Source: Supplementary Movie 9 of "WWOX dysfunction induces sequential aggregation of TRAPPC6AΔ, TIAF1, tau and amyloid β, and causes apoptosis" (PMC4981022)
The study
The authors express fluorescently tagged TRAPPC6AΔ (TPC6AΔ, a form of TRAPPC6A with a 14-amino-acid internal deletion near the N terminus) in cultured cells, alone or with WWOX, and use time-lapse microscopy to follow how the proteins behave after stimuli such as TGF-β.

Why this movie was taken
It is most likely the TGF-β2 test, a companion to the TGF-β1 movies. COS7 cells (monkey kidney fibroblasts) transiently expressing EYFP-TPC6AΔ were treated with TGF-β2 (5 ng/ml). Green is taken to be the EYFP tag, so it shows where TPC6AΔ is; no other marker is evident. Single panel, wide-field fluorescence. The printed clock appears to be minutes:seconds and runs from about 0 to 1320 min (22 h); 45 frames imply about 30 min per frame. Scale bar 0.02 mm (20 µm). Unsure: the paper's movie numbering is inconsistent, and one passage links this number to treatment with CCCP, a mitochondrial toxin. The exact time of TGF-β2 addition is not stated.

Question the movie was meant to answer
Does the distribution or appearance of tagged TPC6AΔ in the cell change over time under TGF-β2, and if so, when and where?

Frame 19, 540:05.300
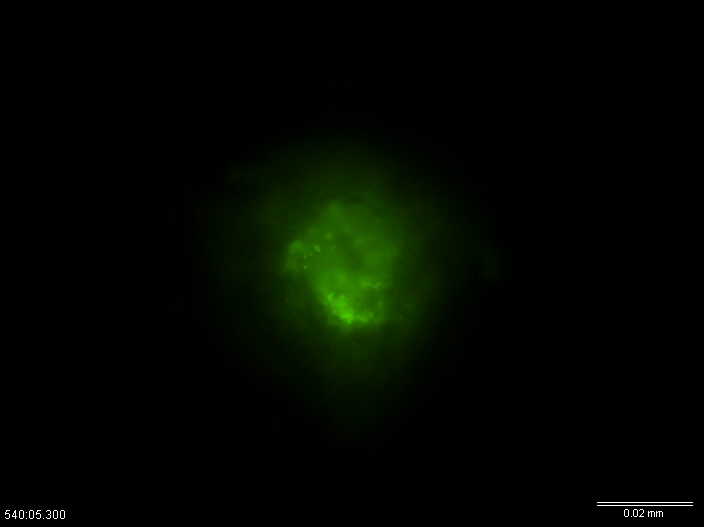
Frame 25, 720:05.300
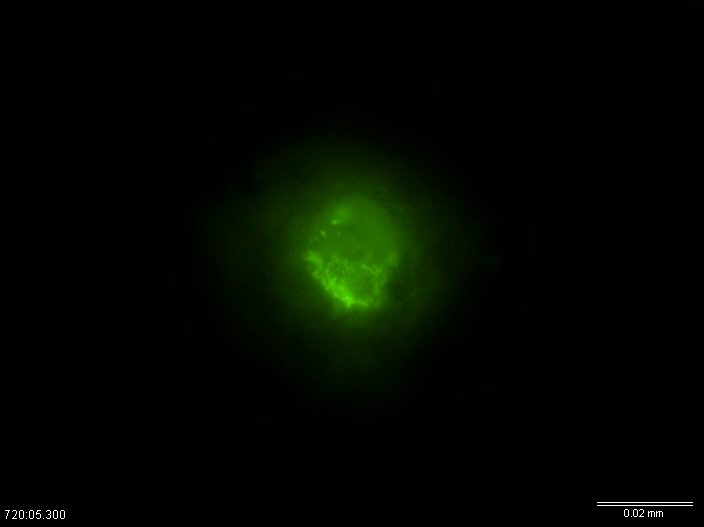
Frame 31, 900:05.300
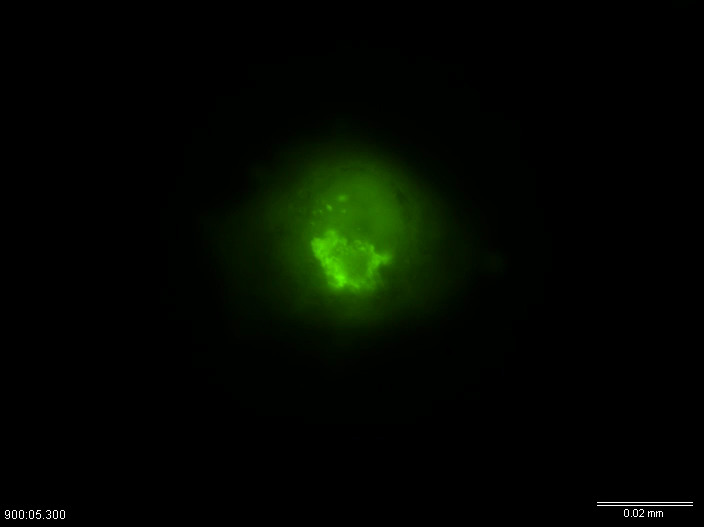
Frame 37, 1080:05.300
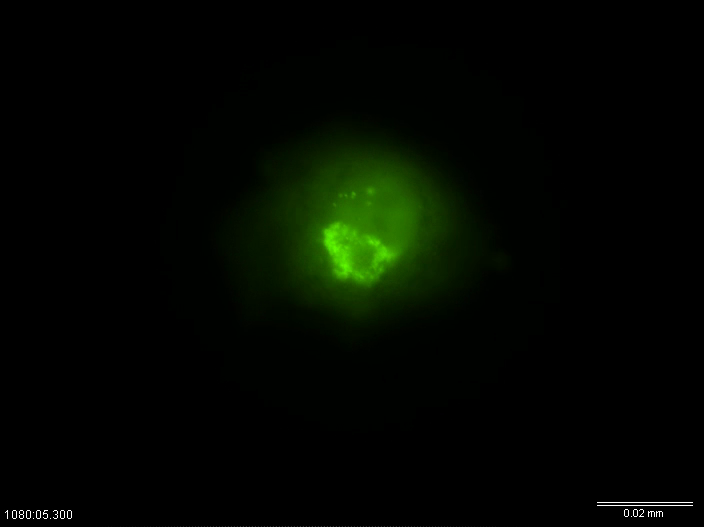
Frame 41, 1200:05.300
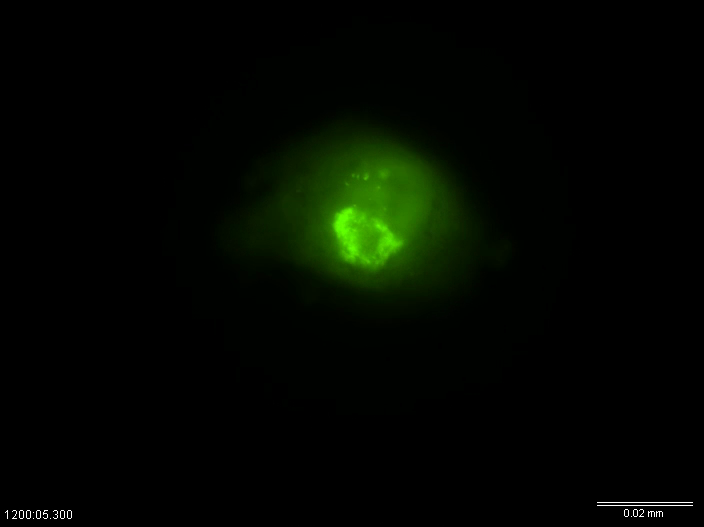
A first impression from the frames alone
The TPC6AΔ ring seems to be packed around a rounded object that does not collapse as the ring tightens. Frames: the band and the short bright element partly enclose a dimmer pocket by about 540 min. The pocket is a smooth, rounded disc by about 780-840 min and is still there at 1320 min. By eye its size changes little after about 840 min, while the granular rim becomes denser and the whole cell contracts. Its level looks closer to that of the nuclear region than to the dark background, although out-of-focus light could fill it. Inference: a loose Golgi ring or a pile of aggregates might be expected to close under this compaction, so the pocket may hold a solid body such as a micronucleus, nuclear lobe, vacuole, swollen endosome or dense centrosomal region. Established: Golgi membranes and aggresomes can both surround the centrosome. The background predicts aggregation, not a stable hollow shell.

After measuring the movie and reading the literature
Tagged protein ring keeps a constant central gap
In the one cell filmed, a bright ring of tagged protein (labelled TRAPPC6AΔ by the authors) beside the nucleus closes around a dimmer pocket about 5 µm wide that keeps its projected size for eight hours; what fills the pocket, and whether anything holds it open, was not tested.

What is missing comes first. This is one cell in one wide-field plane, with no marker for centrosome, Golgi, microtubules, DNA or vacuole and no matched TGF-β2 control. The pocket's content, and whether anything holds it open, cannot be tested here.

What is seen: a faint juxtanuclear cap spreads over ten hours into a granular crescent under the nucleus, partly enclosing a dimmer space. The space is an enclosed minimum in 24 of 24 frames from 22 to 45, and from about frame 26 the rim runs all round it.

The size claim holds by the best measure. At half depth the pocket covers 18.4 ± 0.6 µm² over frames 29-45, without trend, about 4.8 µm across. Shrinking the real images to 80% lowered the reading to 63-71%, so shrinkage would have shown. Between frames 27 and 33 the bright domain fell from 141 to 102 µm² while the pocket went from 16.5 to 18.8. One smaller pocket in the same mass faded by about frame 31.

Several results count against reading this as a solid body. The domain measure is relative to a brightening rim, so some of the shrinkage may be contrast. After frame 33 there is little further tightening, and from frame 40 the rim saturates. The cruder hole-filling area fluctuates widely. The outline is oval to polygonal. The smaller pocket may have been covered rather than closed. Pocket brightness stays at 42-50% of the median crest, as blur would give, though a brighter crest definition gives an upward drift and a poorly fitting blur model predicts too little light. Those tests do not settle whether the pocket is empty.

The likeliest reading is ordinary: membranes or aggregates carrying an overexpressed TRAPP subunit gather round an unlabelled microtubule-organising region. The nearest paper shows that overexpressed TRAPP subunits give circular microtubule arrays in COS cells with the organising centre intact; COS-7 aggresomes also cluster round the centrosome. An open loop in projection is the main rival; a vacuole is possible; a micronucleus is least supported.

The paper reports aggregation only. Figure 5h, cited for this movie, shows a different-looking nucleus, and the text also ties this number to CCCP, so construct and stimulus are insecure. None of five other movies opened shows the ring. What is left as new is one ring with one pocket of constant projected size.

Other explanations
1. Open loop, bowl or folded ribbon in projection, nothing solid inside (about 27%). For: pocket excess stays at 0.42-0.50 of median crest excess, as fixed geometry plus blur gives; after about frame 33 the domain hardly tightens, so no resistance is needed; part of the earlier tightening may be contrast. Against: area did not fall in frames 29-33; the neighbouring pocket disappeared.
2. Vacuole or swollen endosome (about 12%). For: fixed size; dark vacuole-like voids are seen in the cytoplasm of a Movie 5 cell. Against: begins as an incomplete cup, outline not round, interior brighter than the cytoplasm outside the rim. No phase image to test it.
3. Micronucleus or nuclear lobe (about 6%). For: brightness near nuclear (1.02-1.21). Against: pocket brightness rises with the rim; no separate body is seen there before the rim encloses it. No DNA marker to test it.
4. Artefact of display, focus, saturation or compression (about 5%). Against: 24 of 24 frames, starting before saturation, with a scaling control.

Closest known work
Nearest: PMC3261171 (opened at passages): in COS cells overexpression of virtually all TRAPP subunits tested turns astral microtubules into circular arrays, with GFP tags too, MTOC intact. Same protein family and cell line; no TPC6AΔ ring, pocket or time course seen in the passages. What is left as new: only that one juxtanuclear ring, labelled TPC6AΔ, keeps a pocket of constant projected size.
PMC1090566 (opened at passages): live COS-7 aggresomes, cohesive, clustered round the centrosome; no stable dim pocket in passages read.
PMC8699624 (opened at passages): toroidal juxtanuclear ZIKV viroplasm with microtubules in the core, toroid organised by the centrosome; different cause.
PMC9033585 (opened at passages): aggresome seeded by a pHSP27 ring round centrioles.
PMC7290758 (opened at passages): compact Golgi round the centrosome in G1.
PMC5165196 (opened at passages): overexpressed TRAPPC6AΔ mostly perinuclear in A549.
PMC4414138 (opened at passages): same group; cytosolic TPC6AΔ puncta in COS7 with WWOX siRNA; no ring in passages read.

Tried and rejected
Hole-filling pocket area: noisy, 106-339 px in frames 29-45, depends on the weakest point of the rim; replaced by half-depth area. Rim mask plus two-Gaussian halo: predicted less pocket light than observed in 20 of 21 frames, but fitted badly (residuals 15-25 grey levels); reported, not used to decide. Domain threshold tied to the nucleus jumped with nuclear brightness; replaced by relative thresholds, which are themselves sensitive to rim contrast. Enclosed-minimum search in four other movies returned many minima that looked like nucleoli or voids by eye, so it is no specific ring test. Searches 33 and 34 found no nearer match.

